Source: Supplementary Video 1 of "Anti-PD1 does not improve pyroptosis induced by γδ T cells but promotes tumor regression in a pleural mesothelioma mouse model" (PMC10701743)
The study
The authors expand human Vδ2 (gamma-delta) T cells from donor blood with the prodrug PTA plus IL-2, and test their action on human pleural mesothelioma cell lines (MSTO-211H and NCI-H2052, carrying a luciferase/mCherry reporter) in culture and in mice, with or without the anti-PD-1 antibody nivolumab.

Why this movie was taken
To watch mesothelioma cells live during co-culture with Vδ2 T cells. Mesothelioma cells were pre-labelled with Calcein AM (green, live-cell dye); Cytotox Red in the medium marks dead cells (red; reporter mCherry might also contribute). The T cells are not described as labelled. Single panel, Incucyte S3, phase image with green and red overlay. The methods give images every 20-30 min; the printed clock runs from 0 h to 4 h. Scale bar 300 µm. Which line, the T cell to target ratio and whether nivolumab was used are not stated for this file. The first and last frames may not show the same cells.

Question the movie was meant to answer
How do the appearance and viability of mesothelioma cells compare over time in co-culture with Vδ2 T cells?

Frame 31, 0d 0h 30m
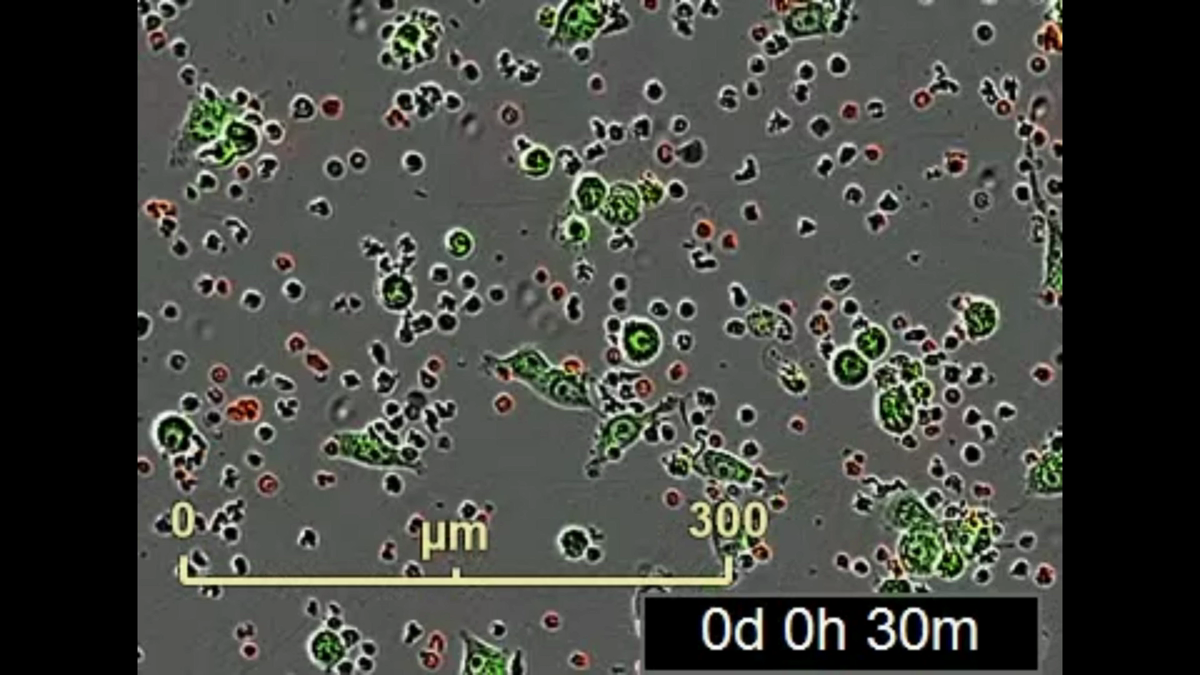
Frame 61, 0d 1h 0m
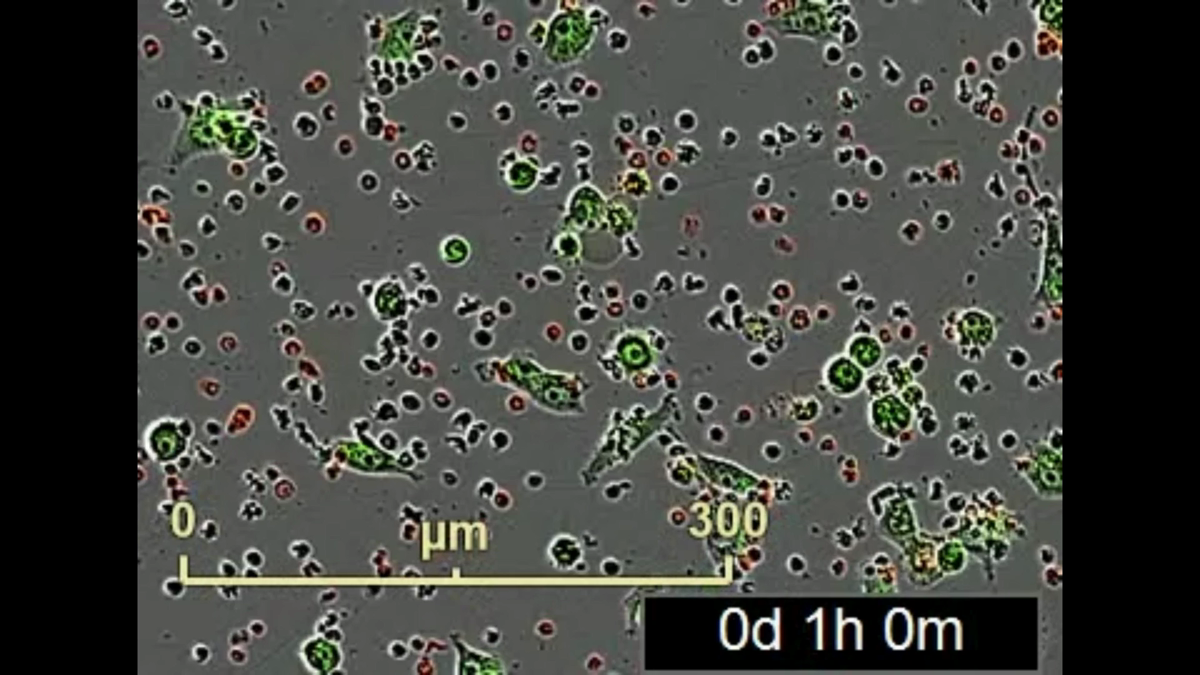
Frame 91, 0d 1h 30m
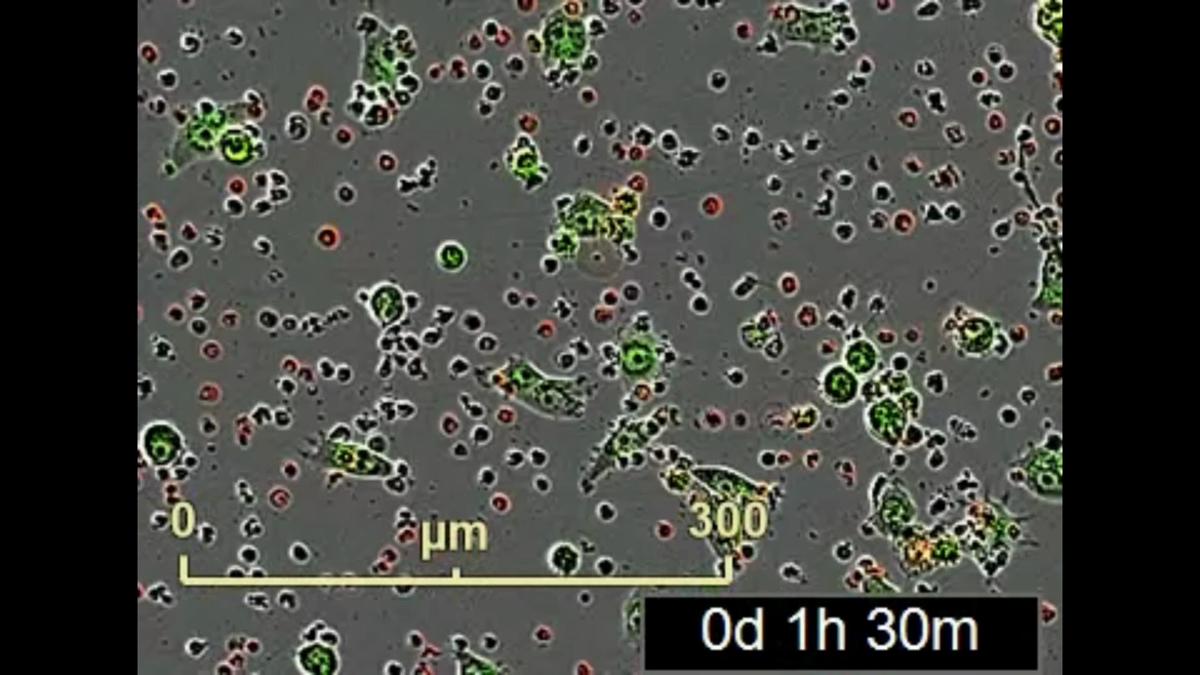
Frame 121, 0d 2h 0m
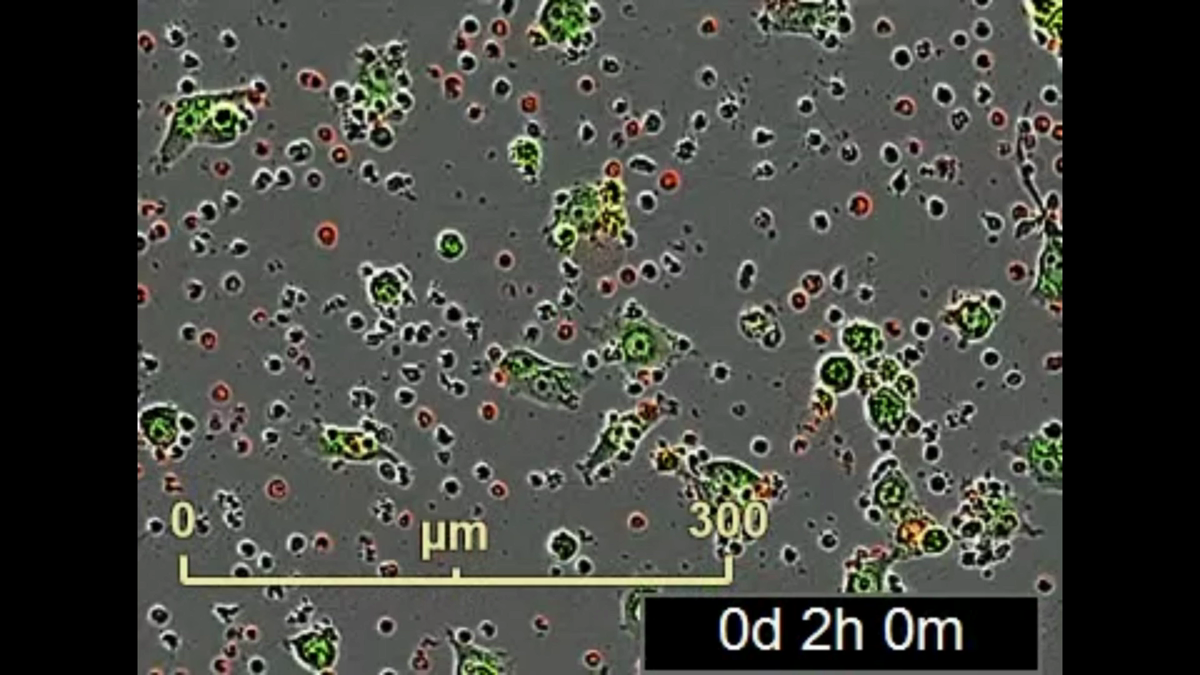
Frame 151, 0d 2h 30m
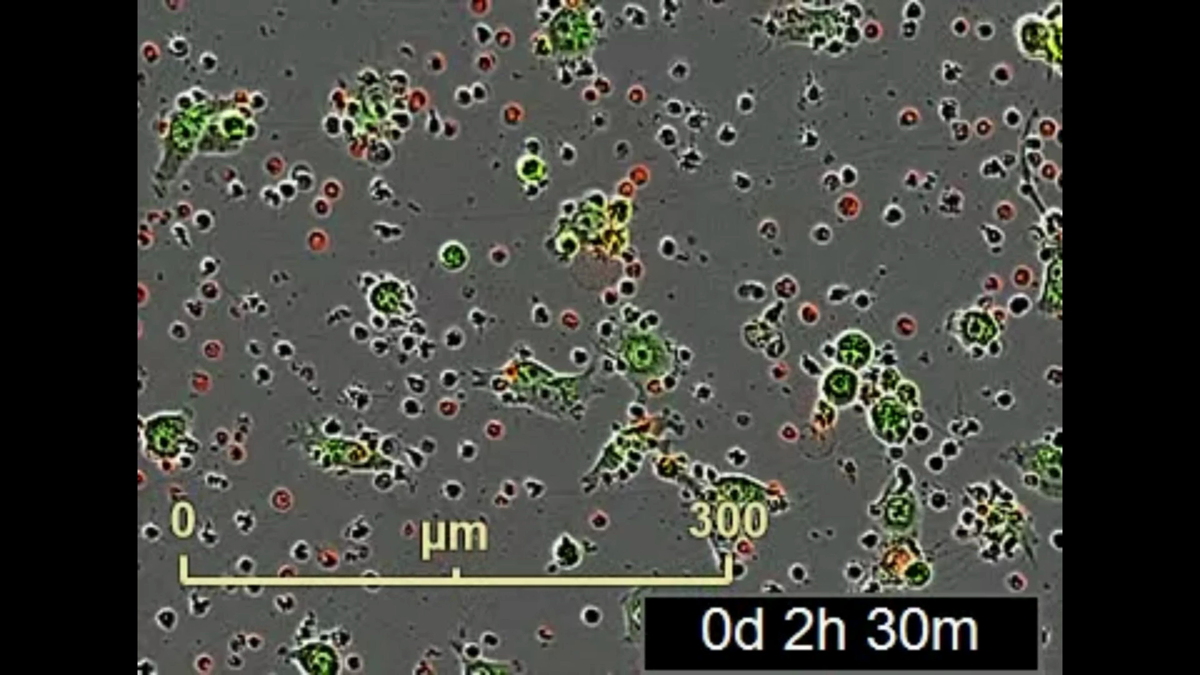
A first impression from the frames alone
One member of a touching pair slowly enlarges for hours without losing Calcein, while its partner does not. Seen: the upper cell goes from about 20 to about 25 µm across between 0h30 and 4 h, passing through lobed (2 h), round (2h30) and pear-shaped (3 h) states, and ends as a smooth sphere. The lower cell barely changes. Inference: if both shapes are true spheres, volume would nearly double, far slower than the ballooning of the lower-clump cell within 1 h. Slow water entry balanced by repair would give a sublethal swollen state; partial flattening, or fusion with a small neighbour or fragment, would also enlarge the outline. The partner shares the same medium, so a global osmotic change is unlikely.

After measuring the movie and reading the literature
One tumour cell slowly enlarges, keeping its dye
In a movie of gamma-delta T cells attacking mesothelioma cells, one of eight measurable round tumour cells grew by about a third in diameter over about two and a half hours while keeping its live-cell dye, but the movie ends before its fate is known and there is no well without T cells for comparison.

The tests that would prove swelling cannot be run on this file: no height, no tumour-only well, no pore or repair marker, no recording past 4 h. What follows is one cell out of eight.

The movie holds nine distinct images, half an hour apart. In the touching pair on the right, the upper tumour cell enlarges. Its half-rise edge grows from 16.4 to 22.4 µm between 0h30 and 4h, and two other edge rules agree (33 to 39%). Growth starts after 1h30. Of eight round green cells I could follow for an hour or more, it alone grew by over 15%; the rest range from -14 to +10%, its partner being +10%. Its interior also turns paler in phase, its halo weakens, and Calcein is kept.

Real swelling with an intact membrane is the best reading, at about even odds. Flattening is the main rival because it would also enlarge and lighten the cell. Fusion is unlikely, since no neighbour of the needed size disappears.

Calcein in this cell doubles per pixel while the field rises 14%. I first took this as support for swelling, since Calcein can brighten with volume. A check went against that: another round cell brightened 1.7-fold while shrinking. Brightening is therefore seen but unexplained, and may be partly optical.

The first reader's mechanism, slow water entry balanced by repair giving a sublethal state, is not shown. One earlier cell in the same movie, as large and pale at 0h30, had shrunk beside a giant bubble by 1h and later turned yellow-red. The upper cell may be on that path. The precedent is imperfect: it was pale from the start, lost green before ballooning, and only half its contour could be fitted. Other pale cells did not visibly balloon. So neither death nor survival can be read from the look.

The authors use this movie to report ballooning and discuss pore-driven swelling. Their arrowed examples are bubbles beside clumps, not a slowly enlarging intact cell, and their blots and tumour sections are population data. The nearest known result is swelling over about 13 minutes before rupture in pyroptotic macrophages. Sublethal T-cell hits and swollen cancer cells that need not rupture are also known.

What remains is a real enlargement of one cell, probably swelling, cause and outcome untested. Volume imaging with a tumour-only well and a longer recording would settle it.

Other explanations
1. Partial flattening or respreading, about 27%. For: it predicts a larger, paler outline; the cell was tapered at 0h; the precedent's neighbour becomes a spread cell. Against: smooth circle with no lamella; flattening alone should not raise total green. That last point is weak, because green also rises in cells that do not enlarge.

2. Optical or display change, about 12%. For: green and red rise together; the file is a sharpened, compressed overlay; the top-centre cell also brightens 1.7 times (33 to 55) while shrinking. Against: field-wide green rises only 14%, and 7 of 8 cells lack the size change.

3. Fusion or uptake, about 5%. For: lobed stage, more green. Against: the neighbouring small green bodies remain visible. The gain, if spherical, needs a donor about 19 µm wide; none is seen to vanish. A second nucleus could not be tested.

4. Growth or mitotic rounding, about 6%: no division seen; too fast for ordinary growth (established knowledge).

5. Bulk osmotic change: unlikely, as 3 of 8 cells shrink slightly or more while one grows.

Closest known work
Nearest: PMC6294780 (opened). Macrophage pyroptosis: gradual swelling, up to 50% in volume, starting about 13 min before rupture and dye entry. Same: swelling before permeability. Differs: minutes, macrophages, no killer cell, real volume measurement. What is left as new is only one slower, unproven example in a T-cell co-culture.

PMC10701743 (source, opened): same movie; ballooning and swelling claimed, no single-cell time course.

PMC8410835 (opened): reversible sublethal perforin hits by CTL; in the passages read, no target swelling is measured.

PMC12613929 (opened): swollen stressed cancer cells may or may not rupture, depending on FGD3; drug-driven.

PMC10657445 (opened): swelling triggers NINJ1 oligomerisation in regulated necrosis; no T cells.

PMC3720853 (opened): target dry mass falls 20 to 60% over 1 to 4 h after T-cell attack; the passages read do not report target volume.

PMC2809319 (opened): Calcein fluorescence calibrated against volume in kidney cells; not shown to apply here.

PMC9288431, PMC9395514 (search hits, not opened): comments on membrane repair.

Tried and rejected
Went against my reading: 7 of 8 round cells do not enlarge by over 15%; the top-centre cell brightens while shrinking, so I withdraw Calcein brightening as support for swelling; the ballooning precedent dimmed and was pale from the start; other pale cells do not balloon; the lower partner also enlarges and brightens somewhat.

Rejected: global overlay rescaling (14% only); green tied to phase brightness except in near-black and saturated pixels; fusion with a visible neighbour. Not usable: half-width of the green profile, which jumps between 7 and 21 px; contour fits with about half coverage for the precedent pair; the bright right-edge pair, cut by the frame until late.

